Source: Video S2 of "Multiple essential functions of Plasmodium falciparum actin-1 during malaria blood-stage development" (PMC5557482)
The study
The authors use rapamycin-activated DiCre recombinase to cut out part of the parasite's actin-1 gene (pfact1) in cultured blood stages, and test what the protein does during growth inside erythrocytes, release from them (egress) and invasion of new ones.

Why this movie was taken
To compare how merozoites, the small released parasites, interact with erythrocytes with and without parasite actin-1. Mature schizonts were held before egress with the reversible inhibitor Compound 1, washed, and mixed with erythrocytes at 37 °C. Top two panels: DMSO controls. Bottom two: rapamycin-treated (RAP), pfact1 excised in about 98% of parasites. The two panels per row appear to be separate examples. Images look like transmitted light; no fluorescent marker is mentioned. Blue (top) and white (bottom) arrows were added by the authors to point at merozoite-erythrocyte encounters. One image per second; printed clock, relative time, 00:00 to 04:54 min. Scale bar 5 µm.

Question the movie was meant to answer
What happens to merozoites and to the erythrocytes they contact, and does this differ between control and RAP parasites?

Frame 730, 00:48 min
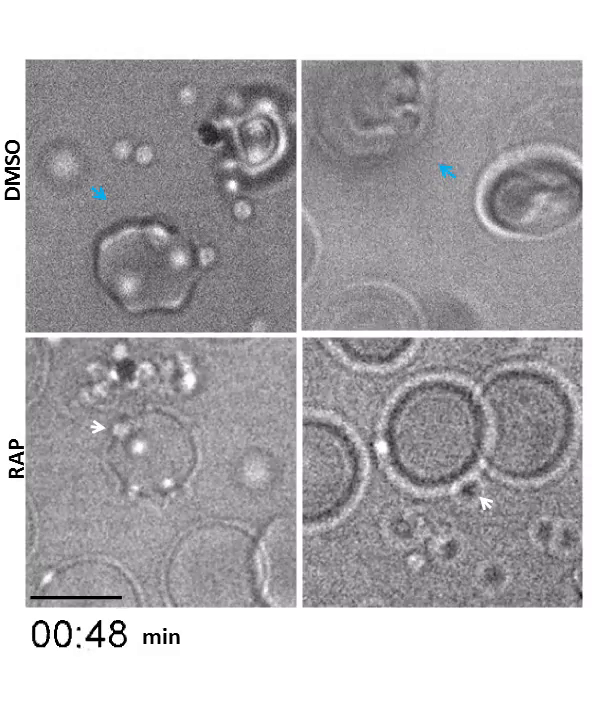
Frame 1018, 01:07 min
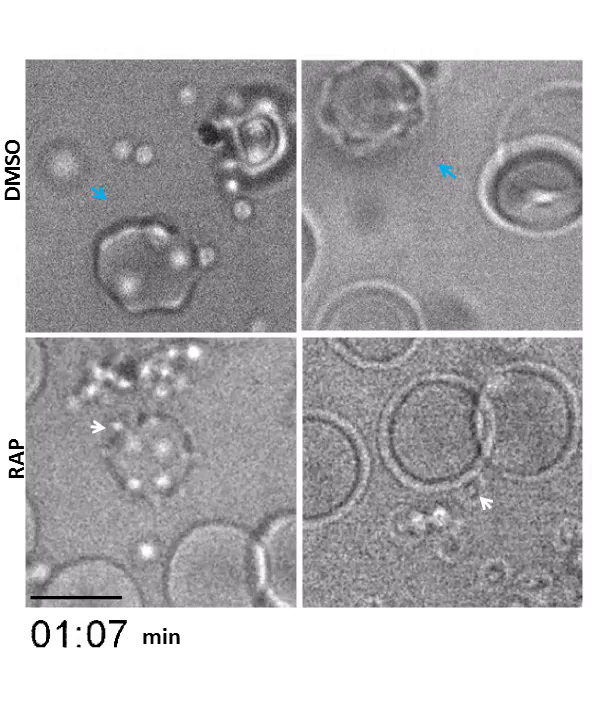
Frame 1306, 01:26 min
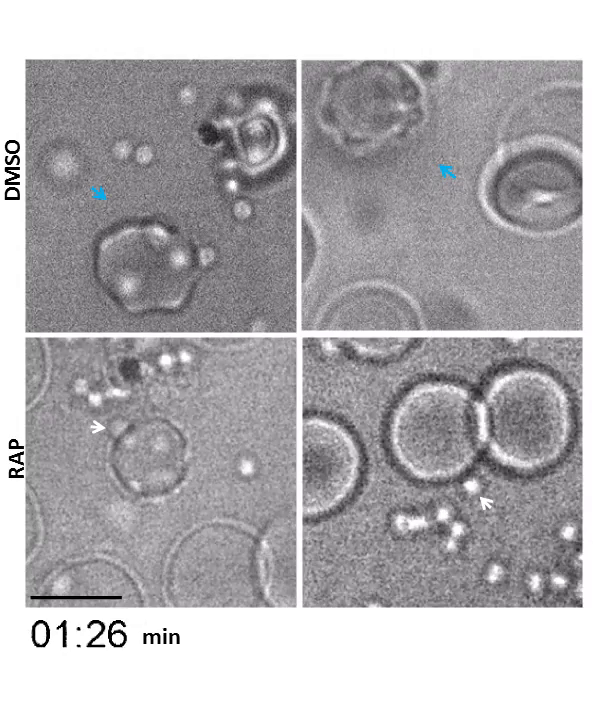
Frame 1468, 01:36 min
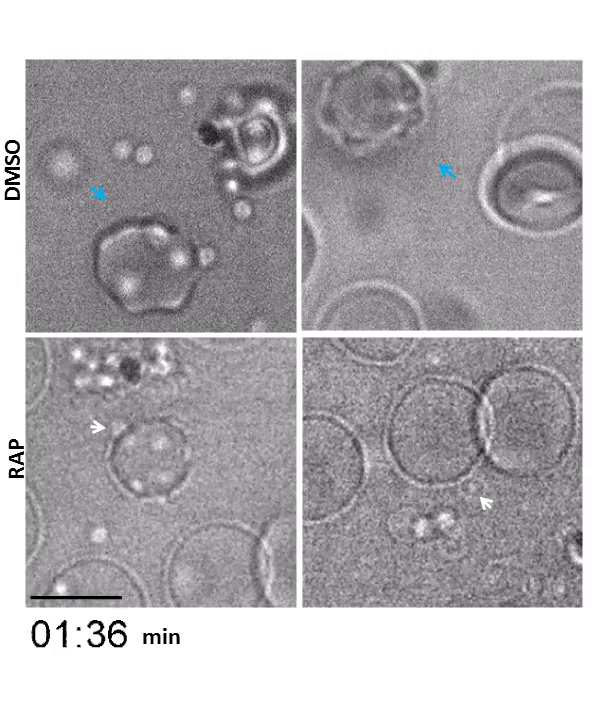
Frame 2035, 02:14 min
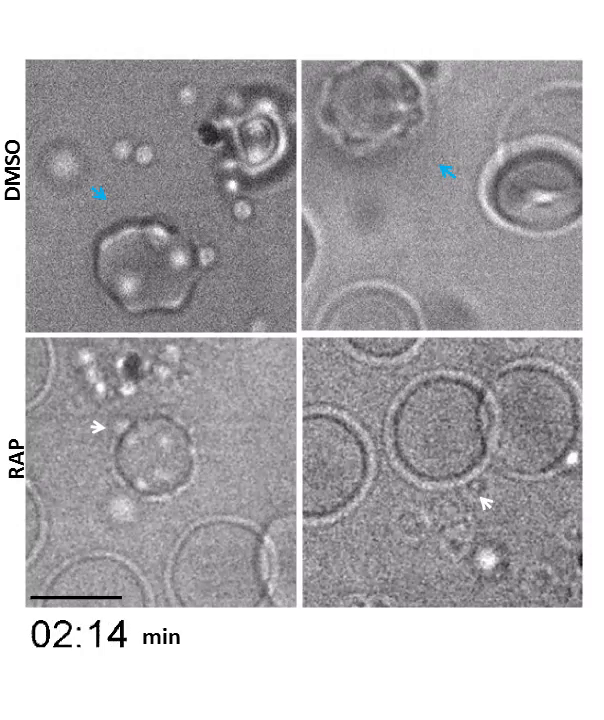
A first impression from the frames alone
Erythrocyte crenates after contact with actin-1-excised parasites, then recovers while the merozoite very probably stays attached. Frames: the host turns angular at about 00:37, is small and spiculated for about two and a half minutes, starts widening at about 03:09, is round by 04:05 and stays round to 04:54. A merozoite remains at the arrowed site throughout, with no notch or visible entry. Established: merozoites with actin blocked by cytochalasin can crenate erythrocytes without entering. Inference: the host disturbance is a finite pulse (rhoptry discharge, brief ion leak or lipid insertion), not something maintained by the bound parasite. Recovery with the parasite still on the rim separates adhesion from host damage and suggests any junction leak closes or is buffered. One cell only.

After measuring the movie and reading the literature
Red cell crinkles and recovers beside blocked parasite
In one filmed case, a red blood cell touched by malaria parasites from a culture made to lose their actin-1 gene shrank into a spiky shape for a few minutes and then became nearly round again, with what is probably the same parasite still at its edge and no entry seen.

What could not be tested comes first: this is one host cell in one focal plane, with no rhoptry marker, no proof that the arrowed merozoite lacked actin-1, and no control recovery, because the two DMSO panels freeze at about 18 and 66 s.

When a malaria merozoite enters a red cell, the host usually crinkles into a spiky 'echinocyte' and relaxes minutes later. The first RAP host goes through that cycle with no visible entry. Crenation occurs in 1 of 2 RAP hosts shown and 2 of 2 DMSO hosts; recovery is seen in the one RAP host and in neither control.

The host is smooth until 35.7 s and angular by 36.8 s. Rim contrast inverts near 176 s with refocusing, so I compared like focus with like. Radius is 50 px before, 40-41 px from 60 to 176 s and 47 px at 260-288 s. A neighbour stays at 53.5-54.8 px. The shrinkage and 94% recovery are real; the exact course between 176 and 240 s is blurred by focus.

A body is found at the arrowed site in most frames. The detector is specific there before crenation and at 240-288 s, but spicules also trigger it in between, and a stricter tracker finds it in only 71% of frames at 240-260 s. Continuity is probable, not proven. The body stays 41-46 px from the host centre while the rim moves in past it and back. Outside the contracted rim, and finally about as deep as at the start, it was probably never internalised.

The first reader missed that another merozoite roams over the host for about 10 s and leaves exactly as crenation starts. The trigger is therefore ambiguous.

The paper reports attachment and poor deformation; I found no crenation or recovery. Crenation without entry is established for cytochalasin D (nearest paper, PMC4344246) and PfMyoA loss (PMC7644091), and recovery by lipid rebalancing is already proposed. Separating host disturbance from entry is not new. What remains is speed in one contact: about 3.5 min, against 5-10 min normally, longer with cytochalasin D or MMV291, and sometimes over 30 min with R1/RON2. One cell cannot overturn that. The claimed closing of a junction leak is untested.

Best account: echinocytosis without entry and ordinary recovery, about 0.7; trigger about even. Decisive: many proven-excised contacts filmed over 10 min in 3D with a rhoptry marker.

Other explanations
1. Another merozoite was the trigger (about 0.4). For: one is on the host face in the 10 s before onset and leaves as crenation begins; the egress cluster overlaps the host at 0 s. Against: it was mobile, whereas the arrowed body had been fixed for about 20 s. Crenation and recovery stand, but not 'recovery with the trigger still attached'.
2. The body is stuck to glass or tethered to the food-vacuole cluster (about 0.2). For: the rim slid about 10 px inward past it; conjoined merozoites occur in this line. Against: field drift was about +21 to +25 px in x and -12 in y, whereas the body moved about +15 and -1, staying 41-46 px from the host centre. This excludes simple glass adhesion better than tethering.
3. Non-excised merozoite that invaded, or invaded and was expelled (about 0.1). For: about 2% non-excised; a few percent of RAP merozoites scored invaded (Fig. 5f); the body ends inside the projected rim. Against: no entry seen before crenation, outside the rim while contracted, and finally within about a pixel of its starting depth.
4. Swap of the arrowed body for another merozoite or spicule during 42-240 s (about 0.15).
5. Crenation unrelated to parasites (about 0.05). Against: neighbours unchanged, abrupt onset beside egress.
6. Focus or segmentation artefact (about 0.03 for the cycle itself; the timing within 176-240 s is affected): matched-focus neighbour is stable.

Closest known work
Nearest: PMC4344246 (Weiss 2015, passages opened). Same: with actin blocked by cytochalasin D, merozoites trigger echinocytosis without entry; recovery after several minutes and a flippase hypothesis are described. It quotes 5-10 min for normal echinocytosis and up to at least 30 min for R1/RON2-blocked contacts. Left as new: one contact in an actin-1 gene-deletion culture, recovering in about 3.5 min.
PMC10128974 (passages opened): actin-1/profilin inhibitor MMV291; adherent merozoites trigger 'greatly prolonged' echinocytosis. Ours recovers quickly.
PMC8206130 (opened): cytochalasin D and R1 still trigger echinocytosis; cytochalasin D delays and prolongs it. Ours goes the other way.
PMC7644091 (opened): genetic PfMyoA loss gives attachment with echinocytosis and no deformation; recovery timing in the knockout not found in the passages read.
PMC10269477 (opened): no mention of echinocytosis.

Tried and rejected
Dark-ridge outline tracing gave focus-dependent radii; replaced by the steepest edge within one contrast sign. Phase-correlation drift locked onto static overlays in one region and failed late in the other; replaced by pigment position and a neighbour circle fit. First null test for the blob detector crashed; rerun. DMSO recovery comparison abandoned: panels frozen. Apparent late engulfment (body inside a dark rim at 200-240 s) traced mainly to the focus flip, though one plane cannot exclude it. Literature searches for AMA1-deficient parasites and recovery without invasion gave no closer case.

